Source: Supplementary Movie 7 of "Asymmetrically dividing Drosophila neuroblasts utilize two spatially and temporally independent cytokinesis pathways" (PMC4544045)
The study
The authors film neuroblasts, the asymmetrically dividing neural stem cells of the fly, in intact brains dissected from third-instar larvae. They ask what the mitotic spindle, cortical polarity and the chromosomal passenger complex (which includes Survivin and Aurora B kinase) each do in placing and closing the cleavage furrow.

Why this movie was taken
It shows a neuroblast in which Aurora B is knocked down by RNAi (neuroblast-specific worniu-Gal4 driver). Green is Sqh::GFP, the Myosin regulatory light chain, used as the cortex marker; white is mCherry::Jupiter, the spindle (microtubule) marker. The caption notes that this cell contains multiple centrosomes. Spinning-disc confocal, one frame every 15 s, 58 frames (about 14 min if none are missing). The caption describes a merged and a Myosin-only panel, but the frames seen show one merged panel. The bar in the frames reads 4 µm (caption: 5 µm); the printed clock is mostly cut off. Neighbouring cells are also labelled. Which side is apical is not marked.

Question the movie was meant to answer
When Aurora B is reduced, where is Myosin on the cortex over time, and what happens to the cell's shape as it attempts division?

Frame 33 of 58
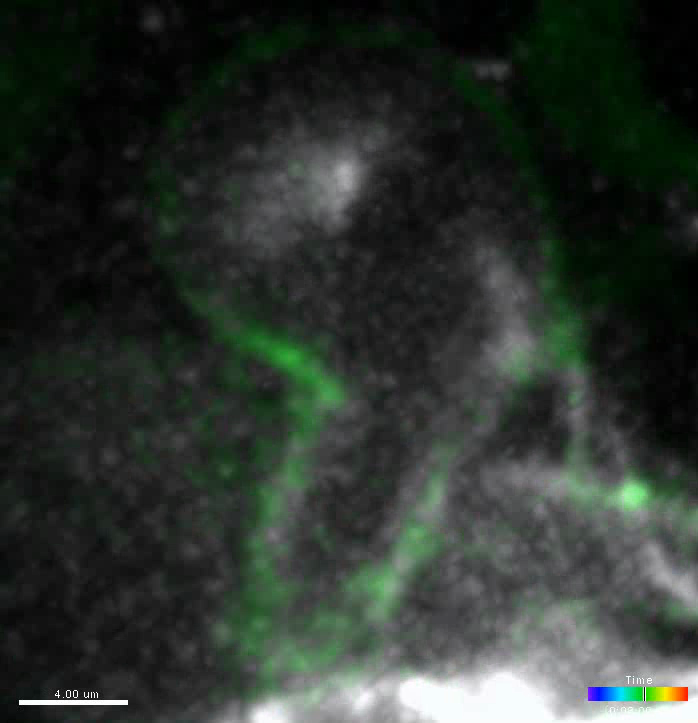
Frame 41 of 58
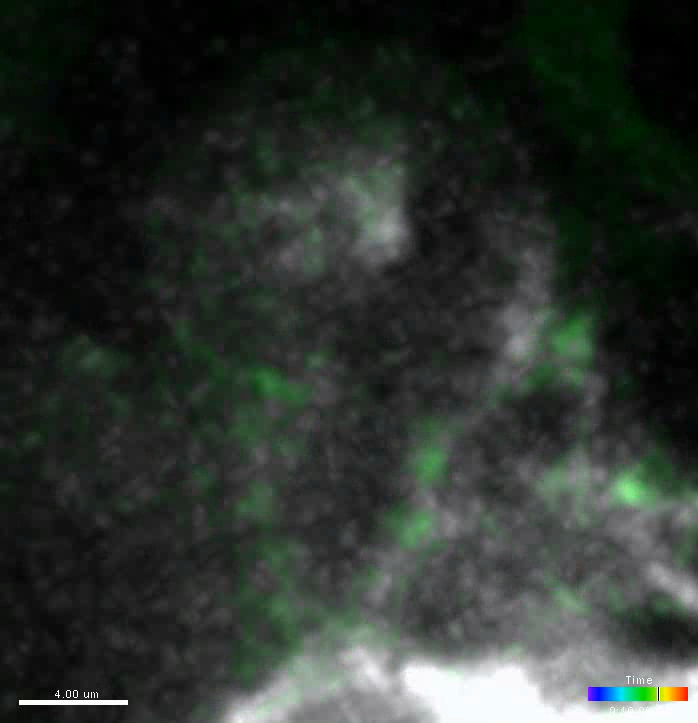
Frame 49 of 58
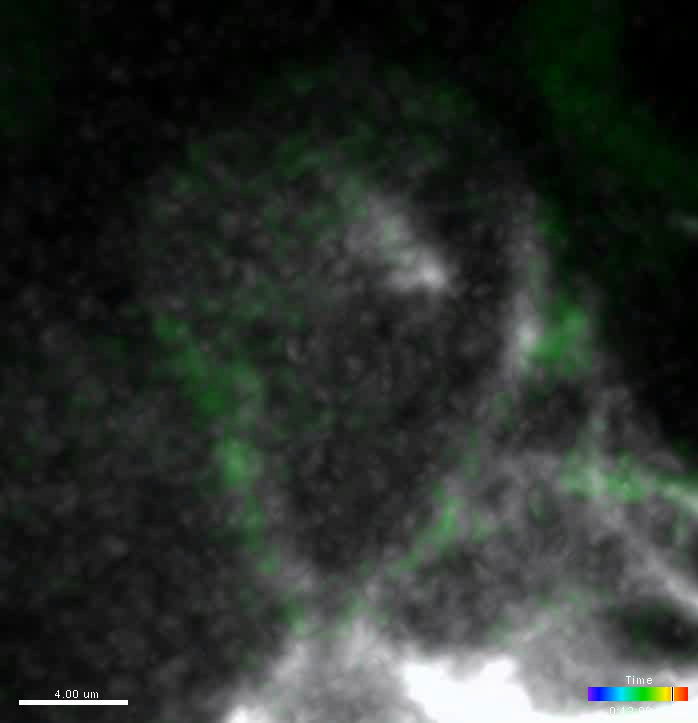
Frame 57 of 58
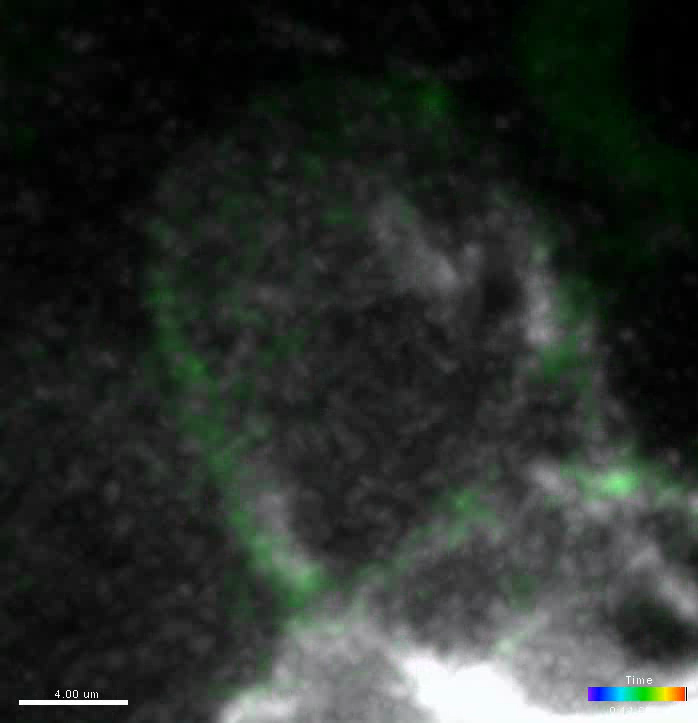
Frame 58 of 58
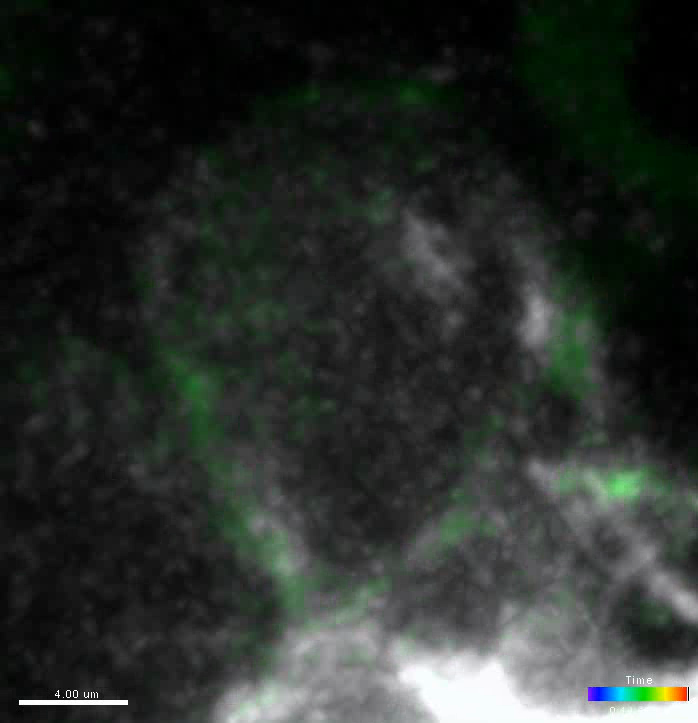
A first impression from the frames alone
The narrowest point moves to the basal tip: the waist reopens while the basal end closes down. The notes call this furrow regression. The frames show two opposite changes. At frames 30-33 the tightest level is mid-neck, and the basal end is still several micrometres wide. By frames 44-49 mid-neck is wide open, yet the two walls converge to a narrow tip where the basal bulge had been, with Sqh::GFP patches at or just beyond it (clearest at 46 and 51). Simple relaxation of a ring should let cytoplasm round out both sides, not empty the basal bulge. Possible explanations are that constriction slid basally because the basal pole could not resist, that neighbours squeezed the bulge back into the cell, or that a very small basal piece was pinched off or stayed connected inside the bright neighbouring tissue. The last would change the verdict from failed cytokinesis to a misplaced, extremely unequal one. Shape change is seen; mechanism is inference.

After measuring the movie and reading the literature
Failed daughter-cell bulge is drawn back into the cell
In the one filmed fly stem cell with reduced Aurora B, the finger it pushed between its neighbours shortens as the failed neck reopens and the neighbours move partly back, so the seemingly tightening end is mostly the finger's rounded tip moving past.

What cannot be tested comes first. Deciding whether a tiny basal piece was cut off, and where the cytoplasm went, needs a volume and a membrane marker in the neuroblast alone; this movie is one plane of one cell, next to very bright neighbours.

The first reader saw the waist of an Aurora B-depleted neuroblast reopen while the basal end seemed to close to a point. The reopening is real: mid-neck width rises from about 4.7 to 9.9 um. The closing is mostly a matter of where one measures. The cell pushes a tube-like lobe into its neighbours until about frame 30, then the lobe shortens; the tip goes out about 3.4-3.9 um and back 2.3-3.1 um. Neighbours are displaced with it and regain 42-59% of their shift at x 290-380 by the end.

Measured from the moving tip, width 4 um above it rises from about 5 to 8 um by hand and automatically, and width 2 um above it is larger by frames 51-57 in every variant. Against this, the automatic trace dips by about 1 um in the last micrometre at frames 45-50, and a lower tip estimate gives a dip of 0.5 um at 2 um. So a brief slight narrowing of the very tip remains possible; a constriction that travelled there is unlikely. Waist Myosin stays at nearly one height and fades as the wall moves outward. Tip Myosin fades too but partly recovers after frame 48, as does the apical cortex. It reaches only 0.36-0.58 of the metaphase cortex, where the wild-type midbody reaches 2.4-3.1.

Lower-half area does not fall from frame 28 on; total area is about 10% higher than before anaphase. What drives the shortening is untested.

Of two other failing movies with a cortex marker, scpo shows a lobe shortening as the furrow reopens, judged by eye and ending flat, not pointed; colcemid has little lobe. The pointed shape is seen in this cell only and may reflect its neighbours.

The source paper shows this cell's tapered end in Fig. 6g, plots re-expansion in Fig. 6h and lists it in Table 1 (n=4). A later neuroblast paper mentions basal cortex retraction after colcemid. What is left is the unmeasured lobe retraction and partial neighbour recoil, a small mechanical detail in one cell. Nothing here overturns failed cytokinesis.

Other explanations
Constriction slid basally (about 5%): for, lower fixed levels narrow, some automatic traces narrow by 0.5-1 um near the tip at frames 45-50, and tip Myosin rises after f48. Against: waist Myosin does not move to the tip; width 2 um above the tip is wider by frames 51-57 in every variant.
Tiny basal piece cut off or tethered (about 5%): for, hazy Sqh at the tip. Against: tip Myosin 0.36-0.58 of cortex versus 2.4-3.1 at the wild-type midbody; lower-half area does not fall. A 1-2 um piece out of plane is untestable here.
Focus change or tilt (about 8%): for, the lower cortex turns ragged from frame 30 and neighbours do not fully return. Against: tip, walls and neighbours move continuously. Cannot be tested without z.
Neighbours squeeze the lobe back: compatible with the main account; movement is seen, cause untested.

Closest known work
PMC4544045 (source; passages, Table 1, Figs 5-7, Supplementary Fig. 5 opened): same cell, reopening and tapered final shape shown. Left over: the unmeasured lobe retraction and partial neighbour recoil, in one cell.
PMC5680339 (passages opened): nearest separate paper; colcemid reduces basal growth, 'also due to a retraction of the cortex'. Same: basal cortex retracts in fly neuroblasts. Differs: colcemid, not Aurora B.
PMC10238489 (passages opened): pbl hypomorph makes abnormally small basal daughters; there the furrow completes.
PMC3672163 (abstract only): Aurora B at the cortex and stable ingression in mammalian cells.

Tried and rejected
Wall tracing fails near the tip, so tip-referenced widths come from hand outlines, then repeated automatically with the tip shifted +/-12 px. My earlier statement that tip width is constant was too strong and is narrowed. Automatic tracking of the basal edge in scpo s6 failed at the lobe's full extension, so that repeat is by eye. A diagonal Sqh band at the lobe base in frames 31-36 was read as the right wall leaning in, not measured. Drift and splices excluded.

